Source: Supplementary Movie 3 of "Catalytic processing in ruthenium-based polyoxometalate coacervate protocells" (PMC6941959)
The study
The authors make synthetic, non-living protocells by turning polymer/ATP (PDDA/ATP) coacervate droplets into membrane-bounded vesicles with polyoxometalates. Vesicles made with phosphotungstate alone (PTA-CVs) can carry enzymes; those made with added ruthenium polyoxometalate (Ru4PCVs) have a catalase-like membrane that breaks down H2O2.

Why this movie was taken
Three protocell populations are mixed in aqueous buffer to test chemical signalling between them. PTA-CVs with FITC-tagged glucose oxidase (GOx; green) make H2O2 from glucose. PTA-CVs with tagged horseradish peroxidase (HRP; red; RITC in the main text, though the movie description says FITC) can use H2O2 to oxidise o-phenylenediamine (o-PD) to 2,3-diaminophenazine (2,3-DAP), which is also green fluorescent. Ru4PCVs are untagged. Glucose (50 mM) and o-PD (1 mM) are added. Single panel, confocal fluorescence overlaid on brightfield. Oxygen is not monitored. Scale bar 10 µm; playback labelled 223x; no clock is printed.

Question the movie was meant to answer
Does fluorescence in the different protocells and the surrounding medium change after the substrates are added, and if so where and when?

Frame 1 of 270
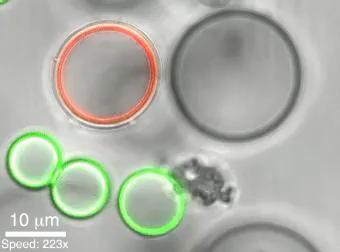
This is a non-living community of three protocell types that communicate by diffusing small molecules. Three small PTA-CVs, about 9-11 µm across, carry FITC-GOx, which uses oxygen to oxidise glucose and releases H2O2. A larger PTA-CV, about 17 µm, carries tagged HRP, which can spend that H2O2 converting o-PD to fluorescent 2,3-DAP. The unlabelled vesicle beside it, about 21 µm, and the one partly in view below are presumably Ru4PCVs, whose catalase-like membrane competes for the same H2O2, splitting it to water and oxygen; that oxygen could in principle feed back to GOx, though this movie cannot show it.

The relay appears not to have produced detectable product yet. Each enzyme's tag is concentrated in its vesicle's rim, with dim lumens. Vesicles of this kind have a polyoxometalate/PDDA membrane, a compressed coacervate layer beneath it and a water-filled lumen (PMC9910039). The HRP tag band, a little over 1 µm thick, cannot separate the first two, so the enzyme may sit in either. Neither the Ru4PCVs nor the buffer has evident 2,3-DAP signal. The granular clump touching one GOx vesicle is probably aggregated coacervate material.

The test is where 2,3-DAP appears first and whether it spreads. Because it shares FITC's channel, new signal will be clearest away from the GOx rims.

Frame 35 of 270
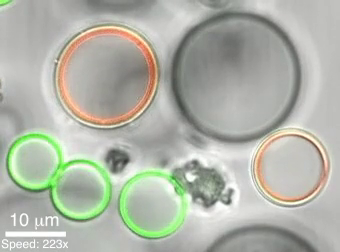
The relay is probably beginning to deliver product, slowly at first and then faster: H2O2 from the GOx vesicles appears to be reaching HRP, which is converting o-PD to 2,3-DAP. The large HRP vesicle's rim gains little in the first fifteen frames, then climbs to about 1.7 times its starting product-channel signal by frame 35, while its HRP tag dims by less than a tenth, so the shift is a real gain and not mainly bleaching. A second HRP vesicle, about 12 µm across, comes to lie against the Ru4PCV abruptly just after the first frame and then stays there; its rim gains signal too. Product looks offset toward the outer edge of these rims, but by only about 0.3 µm, too little in this movie to say which layer makes it.

H2O2 should diffuse between these neighbours in under a second, so the slow, quickening rise more likely reflects H2O2 and product building up than transit time. Faint signal also emerges in the aggregate touching the GOx vesicle, perhaps because its coacervate-like material takes up 2,3-DAP, although stray FITC-GOx is possible. The Ru4PCVs, vesicle lumens and buffer show no clear gain, so any product remains local or too dilute to detect.

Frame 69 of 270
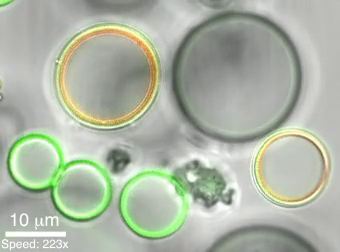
The relay is now clearly delivering product and speeding up: the HRP vesicles turn GOx-derived H2O2 and o-PD into 2,3-DAP faster than it escapes. The larger HRP rim brightens in the product channel about three times faster late in this interval than in the first 25 frames, as expected if H2O2 is accumulating, while the tag stays nearly constant, so bleaching and the focus change I worried about earlier cannot be the main cause. Relative to its own tag, the smaller HRP vesicle gains as much as the larger one, even though it touches a Ru4PCV. That neighbour's presumed catalase-like activity is not visibly starving it.

Product also seems to be leaving its makers. The Ru4PCV rims, which carry no HRP, acquire a faint signal, as do the aggregate, a small separate clump and the rim of a large, out-of-focus, apparently untagged vesicle beneath the GOx pair. All probably take up diffusing 2,3-DAP into polymer-rich material, although o-PD oxidation by the ruthenium polyoxometalate itself is possible. Both HRP lumens also gain a trace of signal, more than the equally rim-bound tag sheds into them, so some product probably enters.

Each HRP rim gains most on sides roughly facing the GOx vesicles, even relative to local tag. The Ru4PCV rim is weakly uneven too, so optics or product spread could explain it without an H2O2 gradient. The buffer shows no rise.

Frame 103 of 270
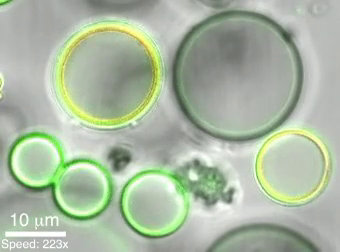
The relay is still running, and the HRP vesicles keep making 2,3-DAP faster than it leaves them. Product signal rises about 1.6-fold around both rims, with no slowing clear of the display limit, while the HRP tag stays steady, and a small tagged vesicle at the edge of view shows the same mix. The two HRP vesicles still keep pace with each other relative to their tags, so the smaller one is not held back by the Ru4PCV it touches, whose presumed catalase-like activity is not removing all the local H2O2.

Parts of both rims have become as bright as the display can show. The weaker GOx-facing bias now seen in the larger rim may therefore be a ceiling rather than a fading H2O2 gradient, and the fine layering of product over tag is too narrow to read.

Signal in both HRP lumens roughly doubles, while the tag remains almost absent there. Product is therefore probably crossing into the water-filled interior, although some membrane glare must contribute. The Ru4PCV rims more than double from a very low level, consistent with uptake of escaped 2,3-DAP, and the blurred vesicle beneath the GOx pair and the aggregate also brighten. GOx rims look steady, but FITC and the display limit would mask modest uptake. The buffer shows no convincing rise.

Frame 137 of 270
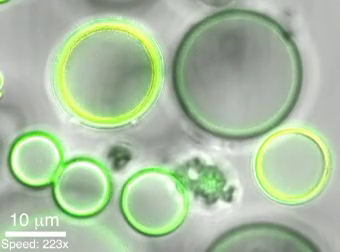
The HRP vesicles keep converting o-PD to 2,3-DAP, and product signal now overwhelms the HRP tag in the larger one. The tag itself does not fade in this interval; it only looks thinner because product outshines it. The enzyme therefore appears to stay in place while its product builds up, with the caution that a tail of 2,3-DAP emission could mask some bleaching. More than half of each HRP rim now sits at the display ceiling, so the flattening of the rims' rise cannot be read as the reaction slowing.

The smaller HRP vesicle looks less advanced only on the side away from most GOx vesicles. Over its whole rim it has at least as much product per tag as the larger one, so neither its distance nor the Ru4PCV beside it has visibly slowed it.

Both HRP lumens brighten by a further half or more without any matching tag signal, which favours product entering the lumen over membrane glare alone. The aggregate gains most among untagged materials, and the Ru4PCV rims and the blurred vesicle beneath the GOx pair keep brightening, consistent with continued uptake of escaped 2,3-DAP. Ru4PCV lumens show only a trace. The buffer shows no clear rise.

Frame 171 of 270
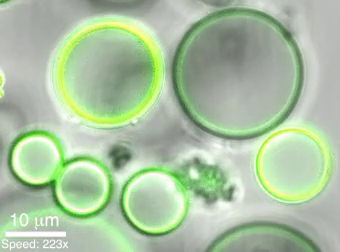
2,3-DAP is now probably spreading through the whole community. The HRP rims appear to level off, but they are at the display ceiling, so their output can no longer be judged from them; the lumens and neighbouring vesicles keep gaining, so release or production continues.

Both HRP lumens brighten steadily, the smaller vesicle's slightly more than the larger's, again with no tag signal to match. GOx lumens gain too, partly through an abrupt focus change midway that also alters the GOx rims, so uptake there is less certain.

The Ru4PCV rims gain by nearly half. Their product band is centred roughly 0.6 µm inside the dark outline, where related vesicles have a coacervate layer beneath the membrane (PMC12258676). That layer may be what holds the product, although the optical section could also offset the band from the brightfield outline. The aggregate brightens, then slips back as focus shifts, so its net gain is small.

The buffer and the Ru4PCV lumens begin to show a very faint signal, only a few per cent of that in the HRP rims. 2,3-DAP therefore still seems to partition strongly into the polymer-rich phase, with a little now free in solution or arriving as stray light.

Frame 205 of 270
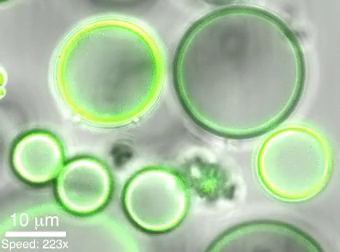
The community keeps retaining 2,3-DAP while it passes into more compartments. The larger HRP rim looks brightest toward the Ru4PCV, but the background is darker there and leaves more room before the display saturates, so this is not good evidence of local production or inward movement. Its product now extends inward of the HRP tag and grades into the lumen, which fits product diffusing into the interior; the tag itself only weakens slightly.

Both HRP lumens continue to brighten, the smaller one by about a quarter. The Ru4PCV rims gain by a similar fraction, still in a band just inside the outline, and their lumens creep upward. Uptake by untagged vesicles therefore shows no sign of filling up. GOx lumens rise as well, in step with the others, so product is a plausible source although FITC shares the channel. The aggregate develops a stronger local focus, perhaps where polymer-rich material binds more 2,3-DAP.

The buffer stays at the very faint level it had reached, far below the HRP rims and lumens, so retention inside protocells still dominates.

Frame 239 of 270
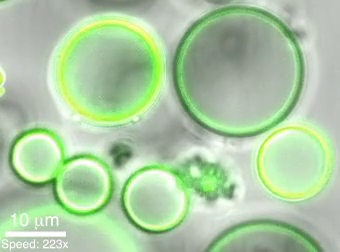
2,3-DAP keeps spreading slowly into neighbouring protocells. The Ru4PCV rims give the cleanest evidence: they gain about a fifth at a steady pace, within a band about 2 µm wide that does not broaden, so more product is loading into the same layer.

The GOx rims brighten a little, but about half or more of that gain arrives in one step late in the interval, when the aggregate and the small clump jump together and the GOx lumens briefly dim. A focus change explains that step. The remaining slow rise could be captured product, since FITC-GOx has no obvious reason to brighten by itself: bleaching would dim it, as would acidification from the gluconic acid made alongside H2O2.

Both HRP lumens brighten further, and in the larger vesicle the inner edge softens into haze reaching deeper, consistent with product leaking inward. The HRP tag declines only slightly, so the shrinking look of its band is mostly product outshining it. Rims at the display ceiling hide whether HRP is still speeding up, holding or slowing.

The buffer's faint signal edges up, but remains much weaker than that of the HRP lumens.

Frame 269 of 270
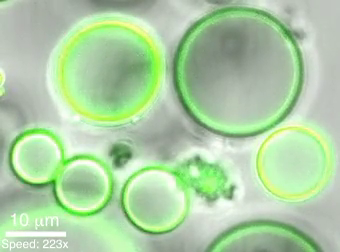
The community ends with 2,3-DAP still building up and its spread unfinished. The Ru4PCV rims gain about a tenth more, in a band no wider than before, and the HRP lumens and Ru4PCV lumens keep rising without levelling off. The aggregate fills in around its bright focus, and the small clump near the GOx vesicles becomes obvious after gaining slowly since much earlier. Because none of these untagged materials has its own fluorophore, escaped product is the likeliest source. Part of the aggregate, clump and GOx-rim gain arrives together in the last few frames, so a focus shift exaggerates it.

The HRP tag remains visible in both HRP vesicles, at more than two-thirds of its starting strength in each. GOx rims hold or rise slightly despite any bleaching of FITC, again consistent with uptake but not separable from it.

The buffer now carries a faint rise in every open area, only about a twentieth of the signal in the HRP rims, which are themselves clipped. Some product is probably free in solution, though stray light from bright vesicles could contribute, and binding within protocells still far outweighs it. The spread supports chemical signalling between protocells, but without no-glucose or Ru4-only controls here, H2O2 dependence and direct o-PD oxidation at Ru4PCVs stay untested.

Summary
Non-living protocells here communicate by diffusion: PTA-CVs with FITC-GOx should make H2O2 from glucose, PTA-CVs with tagged HRP should use it to oxidise o-PD to 2,3-DAP, and Ru4PCVs should degrade some of it. No clock is printed and the frame rate is unknown, so I give times as frames (at 25-30 frames per second, 223x would make the movie about 33-40 min).

At frame 1 each enzyme tag sits mainly at its vesicle rim, and untagged material is dark. Product signal at the HRP rims rises slowly by frame 35 and about three times faster by frame 69, while the HRP tag barely changes. By then the aggregate, Ru4PCV rims, a large out-of-focus untagged vesicle and, faintly, the HRP lumens gain signal too. Both HRP vesicles gain equally relative to their tags, although one touches a Ru4PCV. From about frame 100 the HRP rims reach the display ceiling, so their later plateau says nothing about rate. Ru4PCV rims and HRP lumens keep rising to frame 269, and the buffer gains a faint signal from about frame 150. Product seems to leave the HRP vesicles and bind condensed material.

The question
Largely answered for where and when. Fluorescence changes first and most strongly at the HRP rims (tentative at frame 35, clear at 69), then in Ru4PCV rims and HRP lumens (faint at 69, clear by 137, still rising at 269). GOx lumens also gain, and GOx rims may take up product, but FITC shares their channel and focus steps alter them. The buffer rises last and least, to about a twentieth of the clipped HRP-rim signal.

The order supports product forming at HRP and spreading outward. The movie does not prove that GOx-derived H2O2 drives it, measure H2O2 removal, or show oxygen feedback, because controls without glucose, GOx, HRP or Ru4PCVs are absent here.

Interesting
1. Ru4PCV rims gain product throughout, in a band centred roughly 0.6 µm inside the outline, while their lumens rise only faintly (frames 171-269). The gain is certain, its cause is not: the sub-membrane coacervate may absorb 2,3-DAP, or the ruthenium polyoxometalate may oxidise o-PD itself. The membrane could also hide product, since it quenches another dye, [Ru(bpy)3]2+ (PMC12258676). Add purified 2,3-DAP, or o-PD with and without H2O2, to Ru4PCVs alone.

2. The HRP vesicle touching a Ru4PCV makes as much product per tag as the larger HRP vesicle up to frame 69, before the display saturates. Either Ru4PCVs remove too little H2O2 to starve a neighbour, or H2O2 mixes faster than they consume it; confidence is moderate, with only two vesicles. Compare many HRP vesicles at known distances from Ru4PCVs, with and without Ru4, at a lower detector gain.

3. The untagged aggregate touching a GOx vesicle brightens by frame 35 and keeps gaining signal, while a separate clump gains less. It may be a polymer-rich product sink, or may collect leaked FITC-GOx. The gain is clear, its source uncertain. Repeat with GOx carrying a spectrally distinct tag, and omit o-PD.

